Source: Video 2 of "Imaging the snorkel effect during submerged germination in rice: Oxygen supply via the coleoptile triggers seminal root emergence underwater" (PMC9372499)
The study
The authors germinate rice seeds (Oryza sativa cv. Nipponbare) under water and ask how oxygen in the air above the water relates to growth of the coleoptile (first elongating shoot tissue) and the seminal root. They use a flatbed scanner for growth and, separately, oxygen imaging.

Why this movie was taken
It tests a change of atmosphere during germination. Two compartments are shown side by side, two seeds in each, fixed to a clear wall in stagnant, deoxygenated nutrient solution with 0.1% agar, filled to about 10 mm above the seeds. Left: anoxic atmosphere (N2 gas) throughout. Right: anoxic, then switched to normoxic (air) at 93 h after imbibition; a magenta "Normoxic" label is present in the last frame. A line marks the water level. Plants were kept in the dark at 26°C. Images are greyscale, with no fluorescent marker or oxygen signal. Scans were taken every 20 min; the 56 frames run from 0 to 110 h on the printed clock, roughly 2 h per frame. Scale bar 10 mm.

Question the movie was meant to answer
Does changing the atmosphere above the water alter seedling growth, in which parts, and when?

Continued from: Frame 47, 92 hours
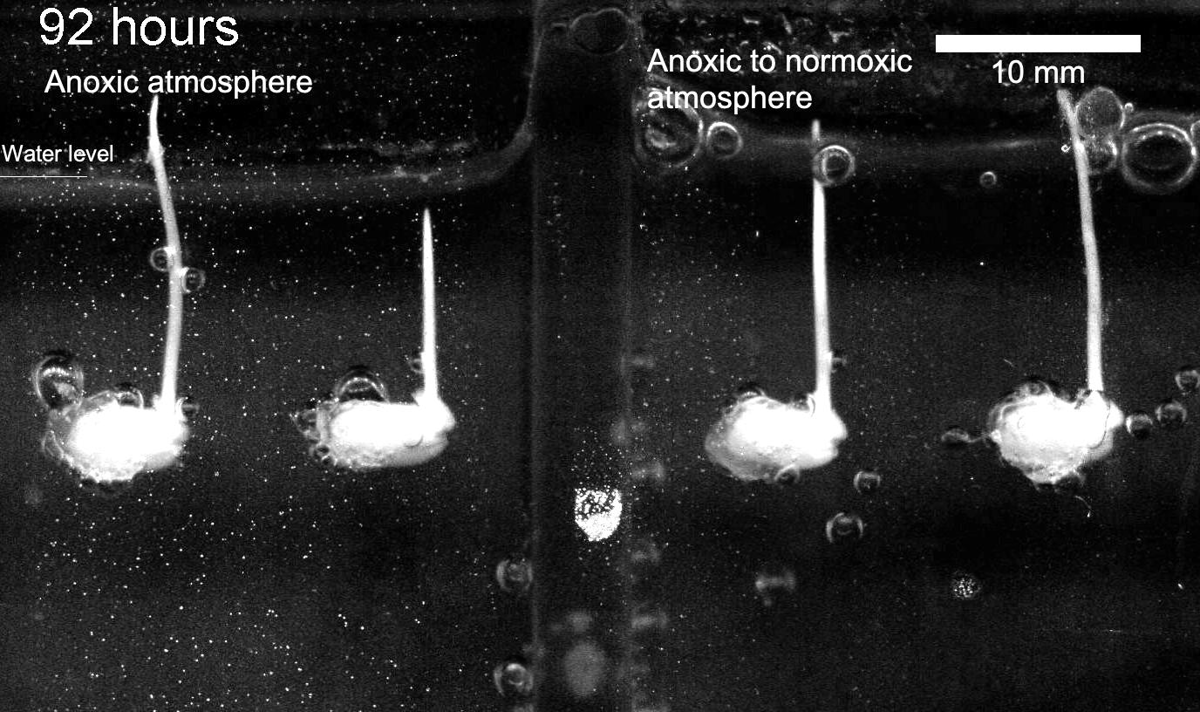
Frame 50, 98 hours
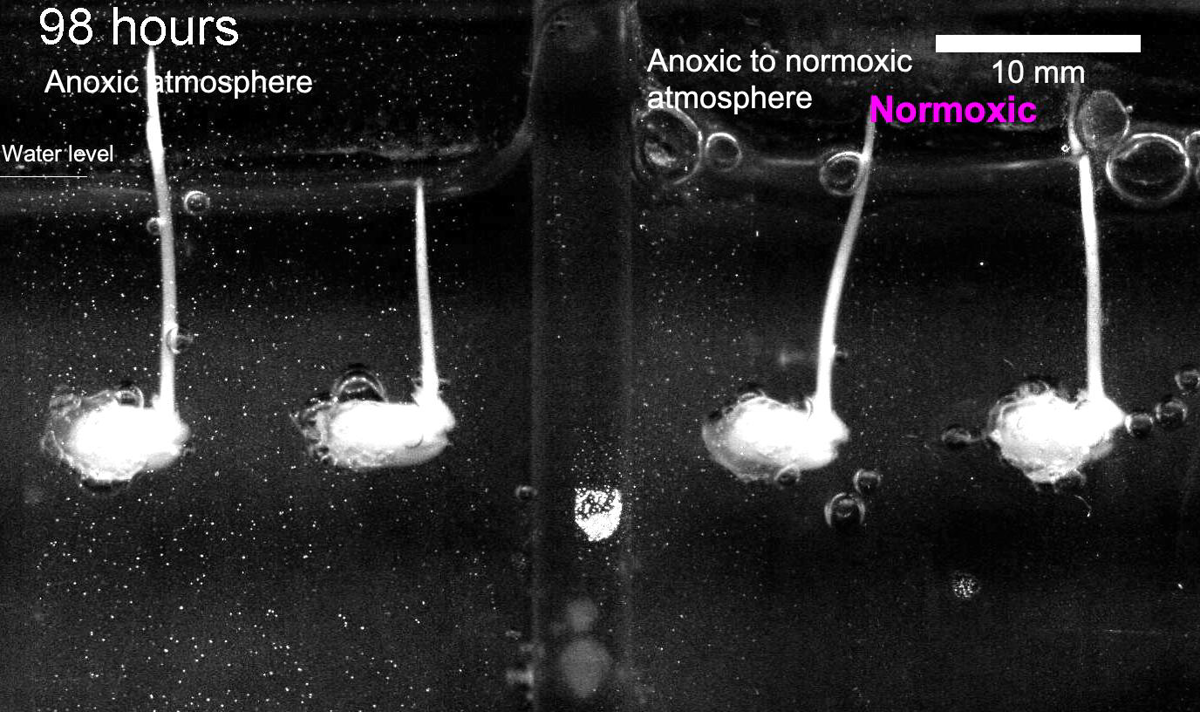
The right seedlings now have air above the water, but in the first 5 h or so neither has produced a visible seminal root. Both embryo ends stay blunt, like those under N2. In open gas, oxygen would diffuse down a shoot this long within seconds to minutes, so any delay probably reflects tissue resistance and consumption, or the time needed to rebuild respiration and restart root cell growth. Oxygen delivery itself is not visible here.

The shoot may be responding sooner. The first right coleoptile gained about 1.8 mm in the 4 h before 92 h but only about 0.2 mm by 94 h, and although a label then covers its tip, it does not show beyond the label at 98 h, which limits its 6 h gain to about 1.2 mm. The left leader, of similar age and also in open gas, gains about 2.4 mm over the same time (0.4 mm per hour), and the slow left shoot adds about 1.5 mm and reaches the surface. This suggests that elongation slows once air arrives, but it rests on one shoot, because the neighbour's tip cannot be followed.

The first right shoot bends sharply between 94 and 96 h. Earlier lean reversals under N2 make circumnutation likelier than an oxygen response.

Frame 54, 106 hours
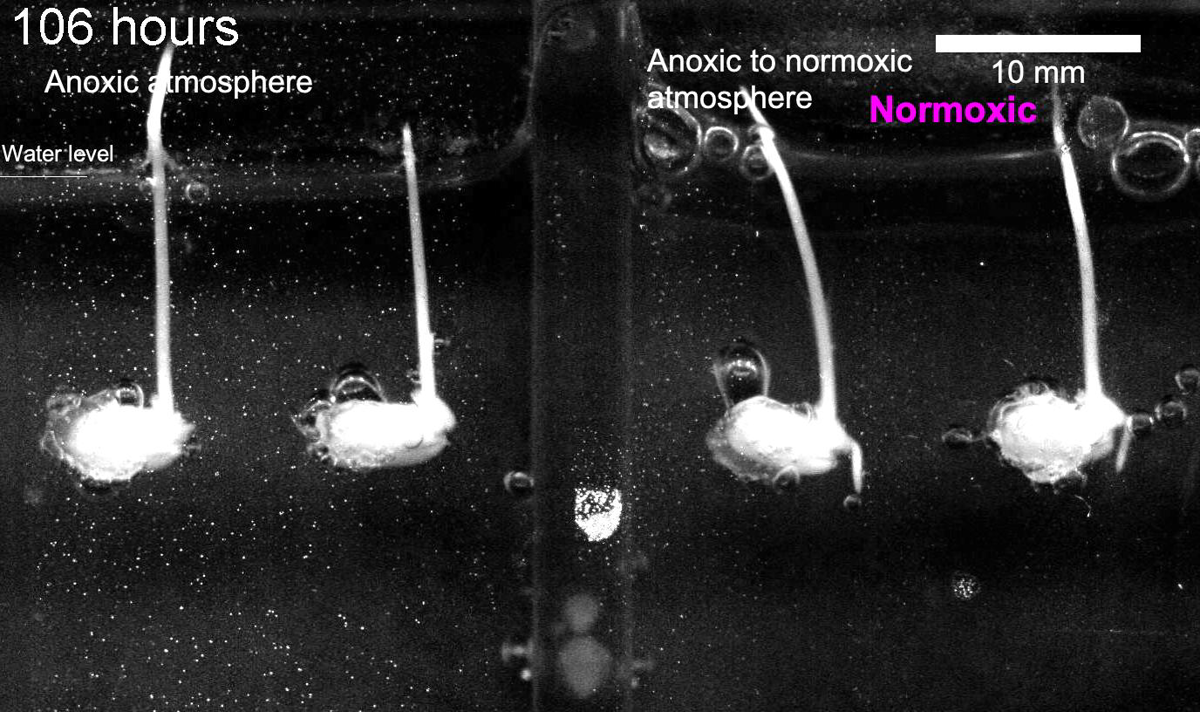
The seminal roots are now growing in both seedlings switched to air, while neither N2 control has a comparable root. The first root appears as a small point at the embryo end by 100 h, about 7 h after the switch, and curves down to roughly 2.5 mm by 106 h. The neighbour's is clear by 104 h and reaches a similar length. In the leading control the embryo end has only sharpened, by about 0.3 mm since 102 h; the slow control's stays blunt although its shoot came through the surface at about 98–102 h. Oxygen, rather than touching gas, therefore probably drives rapid root growth. Restored respiration would supply ATP for root cell division and expansion; gravitropism fits the downward curve.

The coleoptile is the likely oxygen route, but diffusion through 10 mm of stagnant water also takes many hours, so timing alone cannot exclude it.

The first air-exposed shoot gains about 1.3 mm between 100 and 106 h while the slow control gains about 2.4 mm, suggesting that air restrains elongation, though shoot age weakens the comparison. Its lean reverses again, favouring circumnutation. Its grain also tips a few degrees, root end down, between 98 and 100 h as the root starts to show, but that tilt would lean the shoot the other way.

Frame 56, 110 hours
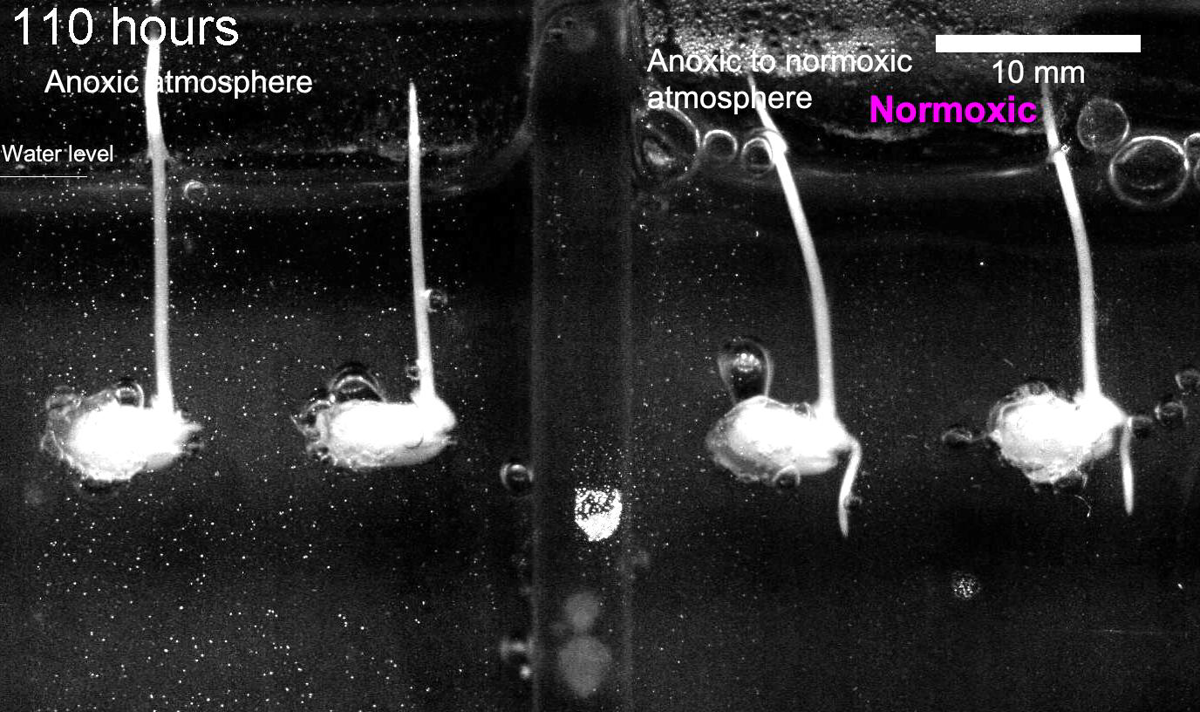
The seminal roots keep elongating in both seedlings switched to air. Each gains about 2.2 mm in 4 h (roughly 0.5 mm per hour), reaching about 4.5 mm. This continued growth points to an energy supply sustained enough to support cell expansion, and probably cell production in the tip, fuelled by restored respiration. The first root turns slightly back toward its grain while the other swings away from its own. Both still head downward, so gravitropism with some nutation is likely.

The N2 controls have no root of this kind, but the leading one is not wholly inactive: its embryo end now carries a pointed outgrowth about 0.6–0.7 mm beyond its earlier blunt edge. It is probably the coleorhiza or root tip starting to push out, so lack of oxygen seems to delay and slow the root rather than forbid it, unless traces of oxygen reached this seedling. The slow control stays blunt.

The shoots show the reverse pattern. The slow control still gains about 2 mm, whereas the first air-exposed shoot adds only about 0.4 mm, strengthening the case that air restrains coleoptile elongation. Its neighbour and the left leader are partly hidden by labels.

Air above the water therefore seems to shift growth from shoot to root within hours, a probable snorkel effect. With only two seeds per condition and no shoot-blocked control, the oxygen route remains inferred.

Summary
Rice seedlings without oxygen put their growth into the coleoptile, probably powered by fermented starch sugars, and hold the root back. All four grains first hydrated and whitened (2–16 h), then pushed out coleoptiles under N2 at about 18–24 h. These organs lengthened with little widening, which fits axial cell expansion. The three leading shoots sped up from under 0.1 mm per hour around 40 h to about 0.4 mm per hour by 92 h; the fourth followed late. The leading left tip emerged at about 82–84 h and both right tips by 92 h, but touching N2 gas changed nothing visible.

After the right compartment received air at 93 h, seminal roots appeared there by 100 and 104 h and reached about 4.5 mm by 110 h. In N2 the leading control showed only a pointed outgrowth of 0.6–0.7 mm at the embryo end, from about 104 h, and the slow control none, while its shoot kept elongating after emerging at about 98–102 h. Restored respiration probably released root growth, with oxygen most likely diffusing down the shoot.

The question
Yes: air above the water was followed by rapid seminal root growth, and the movie shows this clearly within its small sample. All four embryo ends lack a root at 92 h. By 110 h both air-exposed seedlings have roots several times longer than the single small point among the controls, although both control shoots stand in N2 gas. The response became visible about 7–11 h after the switch. N2 delays and slows the root rather than blocking it completely: both seedlings kept under N2 in the study's companion growth recording also began to push out a point by 110 h.

The coleoptile effect is answered partly. From 92 to 110 h the first air-exposed shoot gained just under 3 mm and the slow control about 6 mm. Its slowing began within hours of the switch, while the left leader, of similar age, kept growing at about 0.4 mm per hour to 98 h; labels hide other tips.

This movie alone does not establish the oxygen route: no shoot was blocked or kept submerged in air, and each condition has two seeds. The companion recordings support the shoot. Under air from the start, root growth began only within about 2–6 h of each tip reaching the surface (roughly 76–78 and 82–84 h). In the oxygen images, the water lower down near two seedlings stayed almost free of oxygen until it appeared along each emerged coleoptile and at the embryo end, while water to the side stayed dark.

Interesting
1. Anoxic coleoptiles accelerated at least fourfold between about 40 and 92 h. Fermentation or sugar supply may ramp up, or more cells may enter expansion. I am confident of the acceleration, not its cause. Track cell lengths, sugars and ethanol over time, and test *adh1* or *ramy3D* mutants.

2. A blunt bulge stood at the embryo end before air, and roots later grew from there at about 0.5 mm per hour and headed downward; one control began a much slower outgrowth without air. The root may wait inside its sheath, the coleorhiza, ready to resume and sense gravity. The regrowth is clear; the poised state is a guess. Section embryos at 92 h, label DNA synthesis with EdU around the switch, rotate seedlings when air is admitted, and follow N2 controls longer with trace oxygen measured.

3. Coleoptiles reversed their lean under N2, suggesting that circumnutation continues on fermentative energy. I am moderately sure, since bubbles could push some shoots. Image every few minutes in bubble-free medium, and compare with *lazy1* mutants, whose coleoptile gravitropism and circumnutation are impaired.

